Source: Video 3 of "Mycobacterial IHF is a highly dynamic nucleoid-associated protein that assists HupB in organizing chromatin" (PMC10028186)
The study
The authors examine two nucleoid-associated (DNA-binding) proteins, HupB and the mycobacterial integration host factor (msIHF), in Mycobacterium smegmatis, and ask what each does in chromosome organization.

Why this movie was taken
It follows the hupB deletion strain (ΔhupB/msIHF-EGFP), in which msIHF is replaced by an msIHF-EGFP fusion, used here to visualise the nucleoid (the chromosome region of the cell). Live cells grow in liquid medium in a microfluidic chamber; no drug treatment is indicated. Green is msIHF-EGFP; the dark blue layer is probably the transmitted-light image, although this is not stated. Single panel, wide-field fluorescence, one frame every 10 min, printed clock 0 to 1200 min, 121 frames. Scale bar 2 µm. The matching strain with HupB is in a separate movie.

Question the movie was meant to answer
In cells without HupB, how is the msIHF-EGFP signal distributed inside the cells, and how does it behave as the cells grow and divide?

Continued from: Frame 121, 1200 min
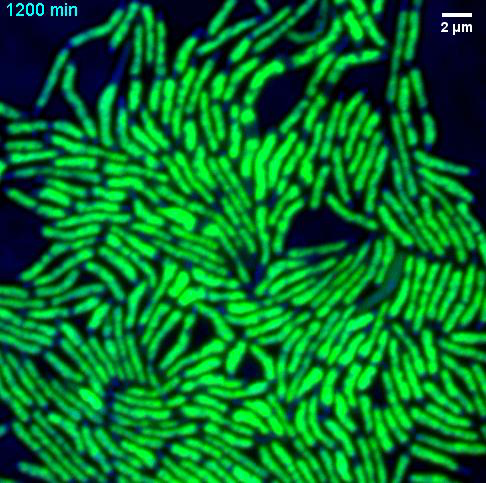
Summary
*M. smegmatis* grows by adding wall at its poles, segregates its chromosomes, then builds a septum whose outer wall tears abruptly, swinging the daughters into a V. Here msIHF-EGFP, which probably marks the nucleoid, passes through this cycle without HupB. A chain of about 15 µm with three signal stretches at 0 min becomes about 42 µm by 300 min and 120 µm by 600 min, doubling roughly every 200 min, then about every 170 min to 870 min by signal area. Stretches rise from about 9 at 300 min to 19 at 450, 40 at 600 and 75 at 770, first in loose waves, later asynchronously. Gaps in msIHF generally appear before cells bend or slide apart there. From about 940 min, crowding increasingly reorients cells, and after 1140 min whole files are pushed outward. One cell keeps a single nucleoid while it elongates from about 700 min, then spreads its signal through the whole cell between 820 and 870 min; another, already bent, loses about two thirds of its signal between 1010 and 1020 min. Neither recovers. By 1200 min the colony fills most of the field and is still growing.

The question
Without HupB, msIHF-EGFP occupies most of each cell's length but is scarce at tips and division gaps, as 0, 700 and 940 min show. It is uneven within cells, sometimes clumped; some clumps smooth out, others precede segregation, and a gap can fill again without division (490 to 550 min). As most cells grow, the signal lengthens, splits and is inherited by both daughters. The movie answers the descriptive question clearly. It only partly tells us about chromosome organization: DNA is not labelled separately, wide-field images blur fine structure, and crowding limits tracking after about 1000 min. In another movie of the study, msIHF-EGFP cells that probably carry HupB also hold the signal in stretches split by gaps, and double in area in about 160 min before novobiocin is added. That is close to the later rate here, but it is one colony under its own display settings, so whether HupB loss changes compaction or timing remains open.

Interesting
Two cells fail differently. The first is arrested long before it dims: from 700 to 820 min it grows from about 3.3 to 4.9 µm while its nucleoid shrinks from about 2.1 to 1.5 µm and its ends fill with diffuse signal. By 870 min the nucleoid has vanished, yet the summed signal is down only about a tenth. msIHF has probably left failing DNA inside a closed cell. The second loses signal and width within 10 min, which suggests lysis. In *M. tuberculosis*, silencing mIHF kills cells, leaving them elongated, without septa and with one nucleoid (PMC6155035); the first cell resembles this, though it still holds msIHF. I am sure of the difference, less of the causes. Propidium iodide plus a DNA dye would test it.

Outward-facing poles often have msIHF-poor tips, up to about 2 µm (700 and 940 min) and nearly 3 µm in one upper-left cell after 1110 min, whose nucleoid stays near 4 µm while the tip extends. Fast polar growth may outpace nucleoid spreading. The tips are clear, the explanation moderately likely. Fluorescent D-amino acid pulse labelling with a DNA dye, in both strains, would test it.

The delay from gap to visible rupture varies, from tens of minutes to about 160 min in the parallel right-hand cells (740 to 910 min). Septation may vary, or neighbours may restrain hinging. I am confident of the variation but not its cause. Labelling FtsZ or Wag31 and membrane, in isolated and confined cells, would distinguish these.

